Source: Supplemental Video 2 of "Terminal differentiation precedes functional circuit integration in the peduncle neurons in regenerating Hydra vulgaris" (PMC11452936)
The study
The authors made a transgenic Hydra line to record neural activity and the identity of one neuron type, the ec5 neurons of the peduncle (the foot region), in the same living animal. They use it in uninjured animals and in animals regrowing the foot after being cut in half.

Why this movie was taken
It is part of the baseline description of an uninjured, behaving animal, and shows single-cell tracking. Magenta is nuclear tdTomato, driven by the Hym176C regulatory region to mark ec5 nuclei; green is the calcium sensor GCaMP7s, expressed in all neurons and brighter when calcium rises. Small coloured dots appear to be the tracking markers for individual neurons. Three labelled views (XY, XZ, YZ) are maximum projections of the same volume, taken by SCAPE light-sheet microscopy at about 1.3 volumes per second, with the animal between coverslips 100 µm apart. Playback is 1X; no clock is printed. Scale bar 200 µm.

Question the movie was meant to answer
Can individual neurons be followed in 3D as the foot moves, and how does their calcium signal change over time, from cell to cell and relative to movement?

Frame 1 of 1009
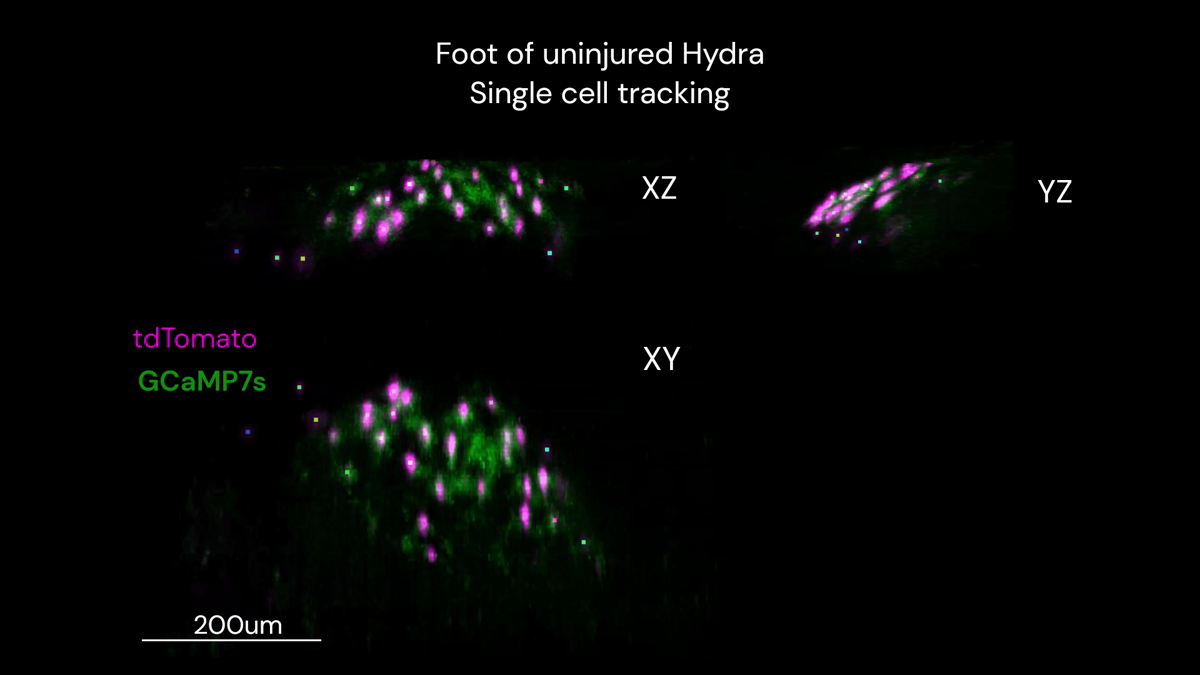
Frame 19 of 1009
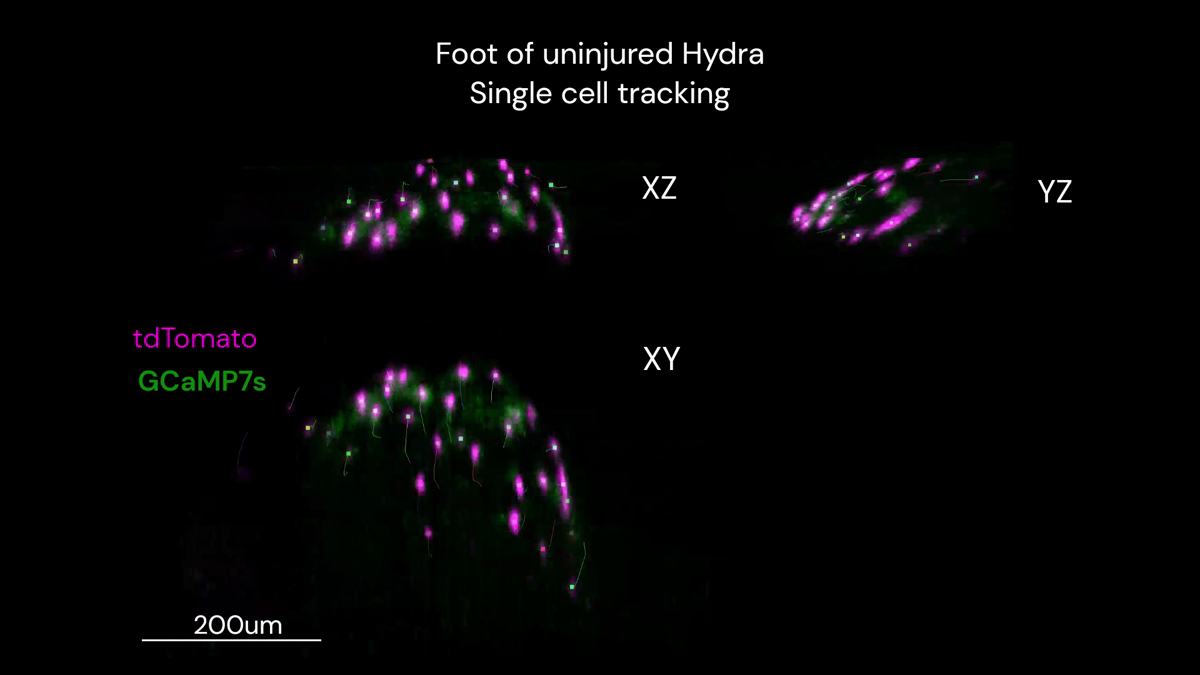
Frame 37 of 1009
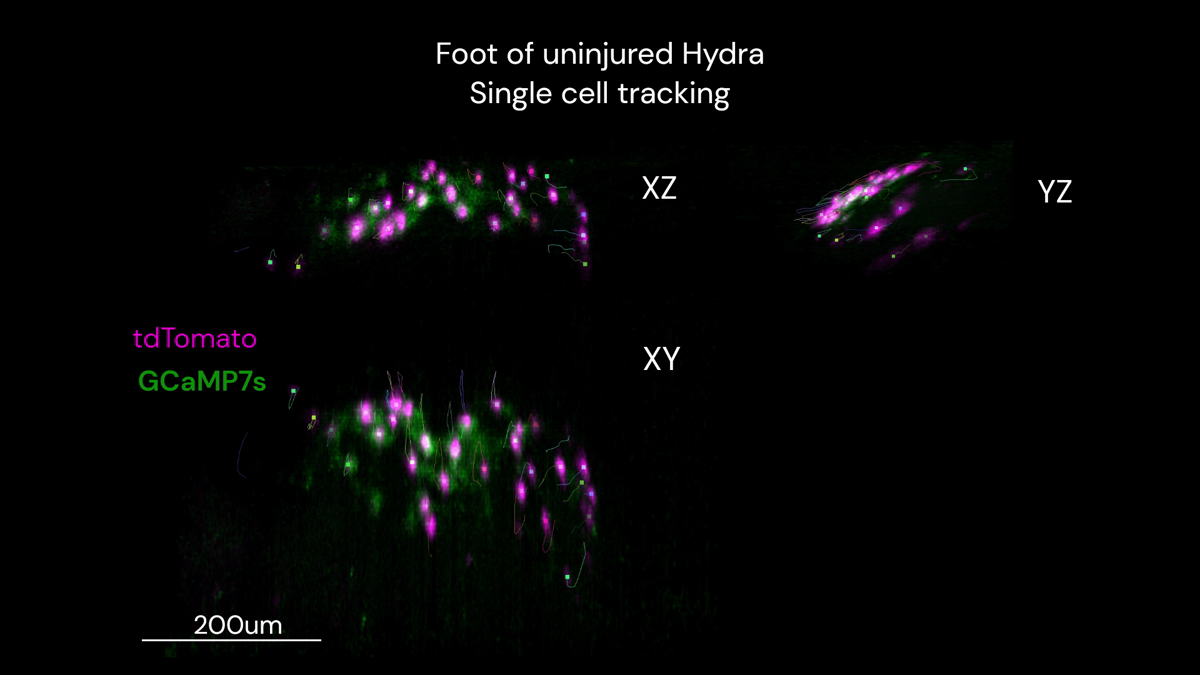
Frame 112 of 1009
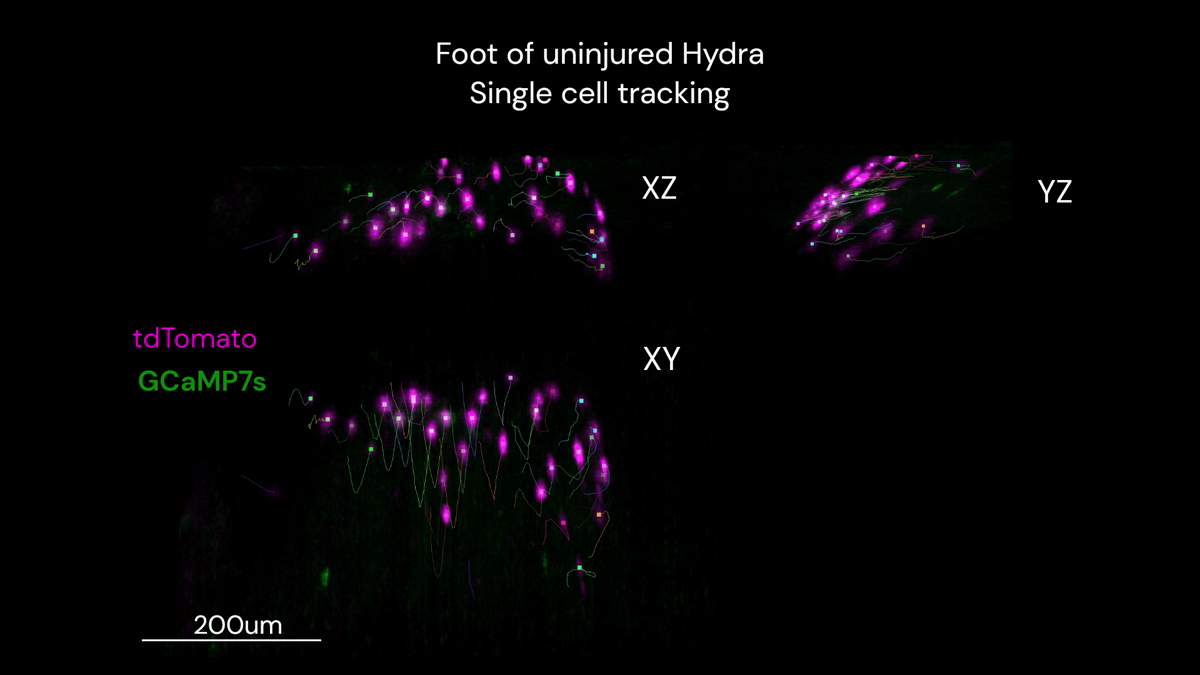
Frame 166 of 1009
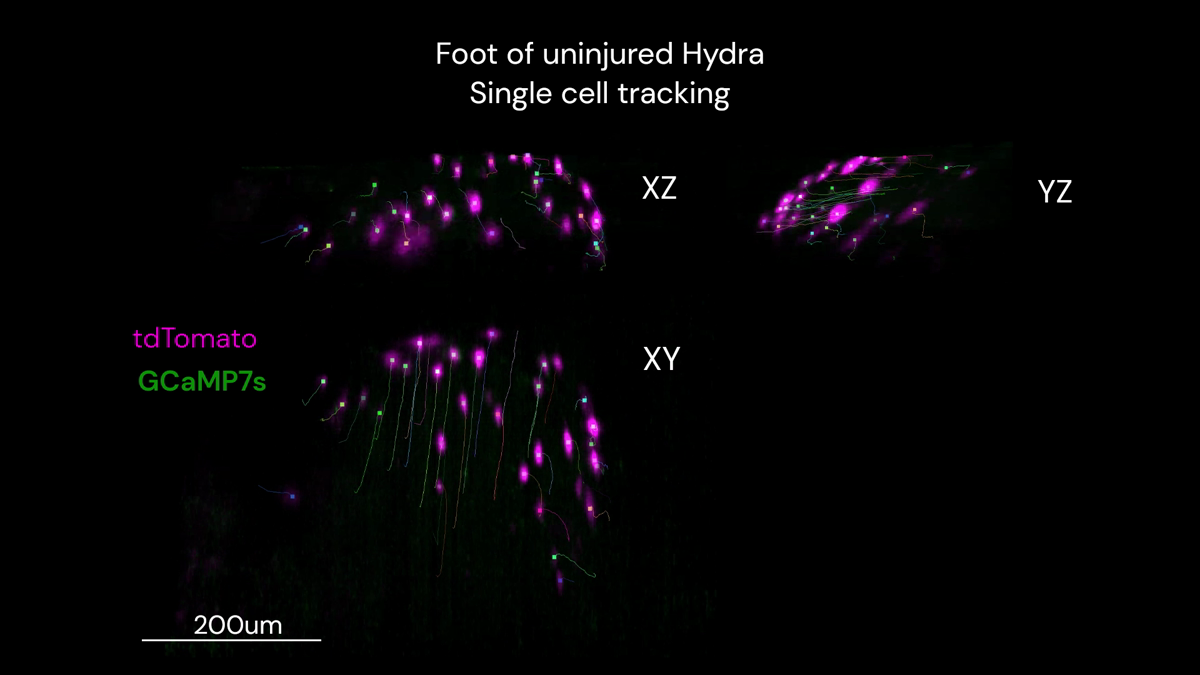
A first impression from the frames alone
First contraction is slow and regional, unlike the two abrupt foot-wide ones. Seen: GCaMP7s builds over several volumes around central ec5 cells, then lasts longest on one side (58, 87), while flank ec5 cells show little. The pull is gradual yet returns edge nuclei by tens of micrometres. At 337 and 763 the signal jumps along the whole arch in one volume. Established: ec5 neurons normally fire together. Inference: the circuit may have a partial, graded mode, or another neuron population or slow summation of small spikes drives this contraction.

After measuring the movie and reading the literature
Foot neurons switch off side by side
In one of three bursts in a single Hydra, nerve-cell activity on the left and centre of the foot rose again while it faded on the right, then died away across the foot over about 18 imaging volumes; in the other two bursts the whole foot lit up in one volume and went dark almost together.

The ec5 neurons of the Hydra foot are described as a circuit that fires as one. The first reader saw a contraction early in this film that looked slow and regional. The regional part holds, in 1 of 3 bursts in one animal; the slow onset cannot be judged.

The film opens with the foot already active, flank included. Green falls until about frame 17, then rises again. This is the tail of a burst whose start was missed, so it cannot be compared with the onsets at 337 and 763, where 5 of 5 regions gain most of their signal in one volume.

The tail itself is unusual. From frame 19 the left and centre re-brighten over four or five volumes, with small steps on the left first, while the right flank fades. Between frames 22 and 40, 11 of 11 left/centre nuclei held or gained signal and 8 of 9 right nuclei lost it; relative to tdTomato, 9 of 11 gained and 9 of 9 lost. Regions then fall below a quarter of their maximum, right to left, at frames 49, 59, 77, 97 and 103. After 337 the same regions do so within 12 frames, and after 763 within 6.

Simple artefacts fit poorly. The right flank is bright at 337 and in the later plateau, so it can be seen and can respond. Calcium rises before tissue moves. Slow sensor decay cannot make one side rise while the other falls. Some measurements are less tidy: the right flank pauses briefly at 19-23, half-maximum off-times after 337 scatter in one view, and two steps in that burst, at 371 and 433, were larger on the left. Per-nucleus switch-off was not measured for the other two bursts.

The best reading, an inference, is that foot neurons that start a burst together need not end it together. The cause is untested: 1.3 volumes per second cannot show spikes, so sustained firing, weak re-recruitment and another neuron type are not separated, and laser onset or uneven mounting could have triggered it.

The source paper plots these cells in Fig 2d, where first-event durations visibly differ, but does not comment, and reports synchrony of 0.84. The nearest work, PMC8144215, finds ec5 synchronous with unequal response sizes and foot-only firing at burst onset; the passages read show no sideways dropout within the foot.

The other uninjured-foot movies are the same recording, and the regenerating feet do not test it. Faster imaging of several uninjured feet, with bursts filmed from start to end, would decide it.

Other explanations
1. Ordinary late phase of a burst, onset missed (20%). For: event 2 also has a slow late plateau (frames 383-421), and its steps at 371 and 433 favour the left. Against: event 2's plateau is on both sides and its bins end within 12 frames; in event 1 left rises while right falls.
2. Same spikes everywhere, with different response size or clearance per cell (15%). For: PMC8144215 reports synchronous but differential responses. Against: bins switch off within 6 frames after 763 and 12 after 337.
3. Depth, crowding or movement out of view (10-15%). For: projections add overlapping light, and nuclei shift between bins. Against: tdTomato normalisation strengthens the split; the rise precedes contraction; the right flank brightens fully at 337 and again in the plateau.
4. Another neuron population, such as the 12% tdTomato-negative cells (10-15%). Against: signal follows ec5-marked positions. Not excluded.
5. Laser onset or one-sided pressure as trigger (untested, 10-15%). It fits a pattern seen only at the start of the film, and would explain the trigger, not remove the pattern.

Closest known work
Nearest: PMC8144215 (opened, passages read). ec5 is a single coactive motor circuit with minimal spike-time spread; cells respond synchronously but to different degrees; the foot circuit can fire without the body at burst onset; procaine shifts phase within the body circuit. Same: ec5 calcium and contraction. Left as new: a side-to-side difference within the untreated foot late in a burst, seen once.
PMC8324302 (opened, passages): peduncle treated as one region; fast contraction-burst and slower oral cells; no regional foot pattern found.
PMC3882753 (opened, passages): innexin-2 gap junctions in peduncle neurons, proposed basis of synchronous firing.
PMC10907378 (opened, passages): nuclear tdTomato plus GCaMP7s tracking method.
PMC7452734 (opened, passages): contraction bursts by whole-body fluorescence.
Searches in checks gave nothing closer; they cover open-access titles and abstracts only. Szymanski and Yuste 2019 on muscle waves was not read, known only through citation in PMC8324302 and PMC7452734.

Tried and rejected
Rejected: that the event is shown to be a slow-onset burst (onset precedes frame 1); that flank cells were silent (active at frames 1-13); that depth or crowding alone explains it (tdTomato and frame-337 normalisation). Per-cell tracking through the 337 jump (19 tracks, many gaps) was too broken to compare the same cells, so fixed x-bins were used; nuclei shift sideways between events, so bins are not identical cells. XZ half-maximum off-times after 337 scatter over 88 frames because of repeated spikes; the 25% level (437-449) and XY half-maximum (433-443) do not. Kymographs of MOESM9 and MOESM10 were uninformative by region. A first statistics script failed on missing values and was rerun with nuclei lacking data dropped.

